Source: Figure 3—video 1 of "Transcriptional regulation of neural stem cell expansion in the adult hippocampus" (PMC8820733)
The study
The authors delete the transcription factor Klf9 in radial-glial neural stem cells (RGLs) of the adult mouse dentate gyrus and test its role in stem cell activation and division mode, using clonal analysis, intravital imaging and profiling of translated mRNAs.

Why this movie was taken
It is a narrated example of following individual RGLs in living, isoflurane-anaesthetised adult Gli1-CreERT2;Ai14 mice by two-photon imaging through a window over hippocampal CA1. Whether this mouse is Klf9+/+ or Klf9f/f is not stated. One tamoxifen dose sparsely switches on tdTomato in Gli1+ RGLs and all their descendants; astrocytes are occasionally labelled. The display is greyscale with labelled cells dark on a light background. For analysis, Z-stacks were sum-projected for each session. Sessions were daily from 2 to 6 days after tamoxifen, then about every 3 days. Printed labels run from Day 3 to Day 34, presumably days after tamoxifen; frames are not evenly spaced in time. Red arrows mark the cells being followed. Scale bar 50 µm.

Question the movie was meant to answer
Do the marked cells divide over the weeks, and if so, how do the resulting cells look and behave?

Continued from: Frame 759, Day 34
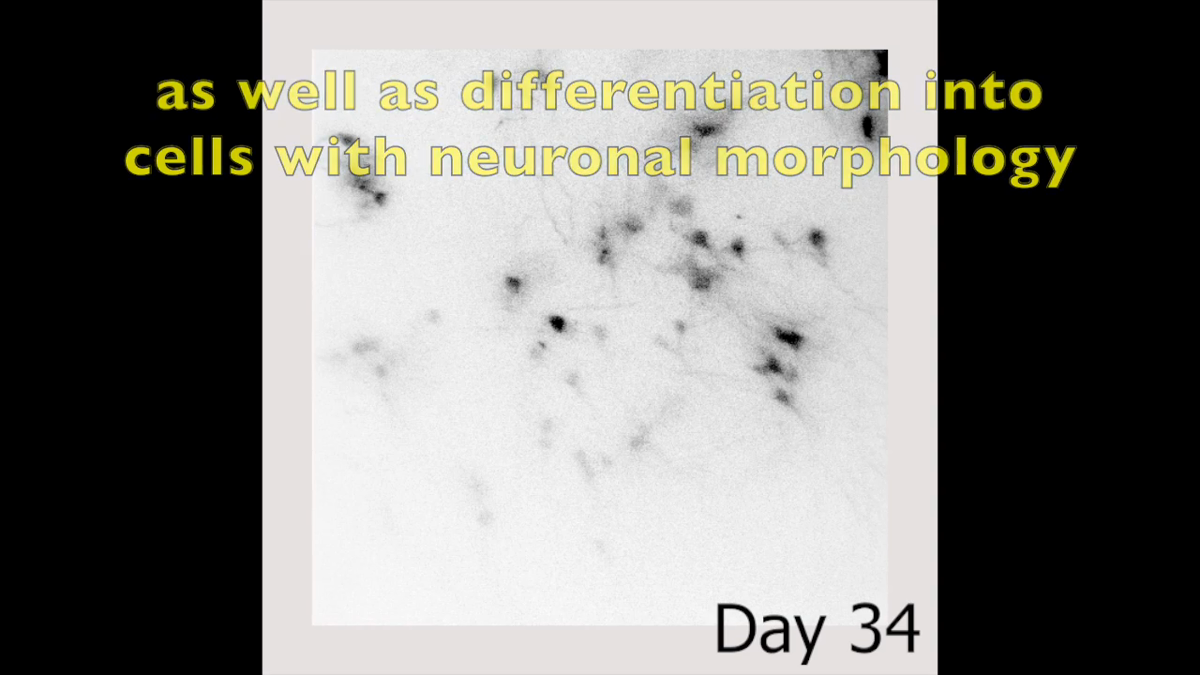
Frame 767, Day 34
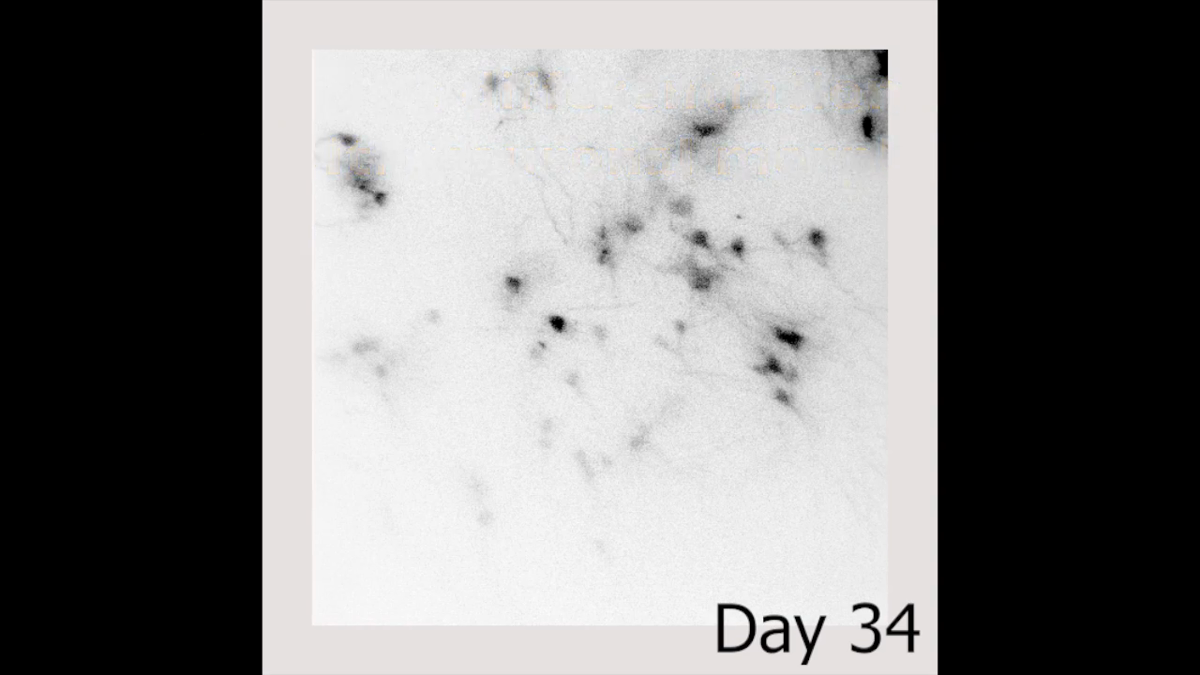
The cells have not advanced in time: this is the same Day 34 session, and every soma and fibre is unchanged. With the caption gone, two small cells at the tissue edge are clear, with thin looping processes, and long, slightly wavy fibres run from near them toward the dispersed cells. A rounded soma beyond the dispersed group tapers into a process that seems to continue as a long thin fibre. That is the best candidate here for the authors' "neuronal morphology", though it cannot be assigned to either clone, and dendrite and axon cannot be told apart.

Overall, single cells that were stable for days very probably divided repeatedly, and their progeny dispersed and then thinned out. This fits a neurogenic burst, as described in other adult hippocampal work. With the genotype unstated and mother survival unresolved, the movie cannot itself show what Klf9 does.

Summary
Adult radial-glial stem cells are mostly quiescent. Once activated, they can give rise to progenitors that divide, migrate and become granule neurons, and inherited tdTomato marks the whole lineage. From Day 3 to Day 6 the followed cells stayed single, settled somata. The first arrowed cell was larger and elongated by Day 9, was very probably a small cluster by Day 12, and by Day 15 had become about six bodies, some several soma widths away. An unmarked cell near the field's edge did the same: one soma to Day 9, two on Day 12, about five slender bodies on Day 15, and mostly gone from the site by Day 18. A second arrowed cell, beside the angled radial cell, was still single on Day 12, changed form by Day 15 and was probably a dispersing clone by Day 18. Both arrowed clones had broken up into scattered small somata by Day 27. By Day 34 fewer, more strongly labelled somata remained among long fine fibres, consistent with migration ending, neuronal maturation and selective survival. The angled radial cell kept its scaffold through the early weeks without visible division. This fits a neurogenic burst, although tdTomato reports ancestry rather than cell type.

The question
Yes, as to division; only partly as to fate. Three marked cells very probably divided, two arrowed and one not. The clearest evidence is at the first arrowed site (one soma on Days 3–6, a cluster on Day 12, scattered bodies on Day 15, with labelled neighbours in place) and at the unmarked site (one soma, then two, then about five). The second arrowed site supports this on Days 15–18. The daughters first stay in contact, then become small, elongated and dispersed; later cells are rounder, some with a thin process (Days 27–34). The authors title this an example of asymmetric division. Dispersal and repeated division fit that and differ from their companion symmetric example, where two process-bearing daughters stay together and stop dividing. But asymmetry requires that a stem cell remains, and no radial mother can be identified at the clones' origins. Mitosis itself is not seen, three-day gaps hide the division order, and projection obscures counts. Late lineage assignment and neuronal identity also remain unresolved. With the genotype unstated, Klf9's effect cannot be judged.

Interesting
1. Neighbouring cells activated at different times: the first arrowed site and the unmarked edge site expanded by Day 12, the second arrowed site about three days later, while the angled radial cell showed no division. Cell-intrinsic state or very local cues could set the timing. I am fairly confident of the difference, not its cause. Imaging a Klf9 or cell-cycle reporter alongside tdTomato would test this.

2. Small bodies gathered beside the haloed cell from Day 18, reaching about six on Day 27 and thinning to four on Day 30 and about three on Day 34. This cell could be an astrocyte that holds or supports newborn cells, or a late-dividing stem cell. The clustering is clear; its origin is not. Multicolour clonal labelling, GFAP and S100β staining and daily imaging would separate these.

3. Labelled bodies thinned between Day 27 and Day 34, while several survivors grew brighter without clearly enlarging. This could be selective death and reporter accumulation during maturation, but sampling depth probably changed too, so my confidence is low. One stationary soma had already tripled in signal between Days 24 and 27, more than the cells around it, which favours a real change in that cell. Depth-matched stacks with a death reporter, or blocking apoptosis in the lineage, would test it.

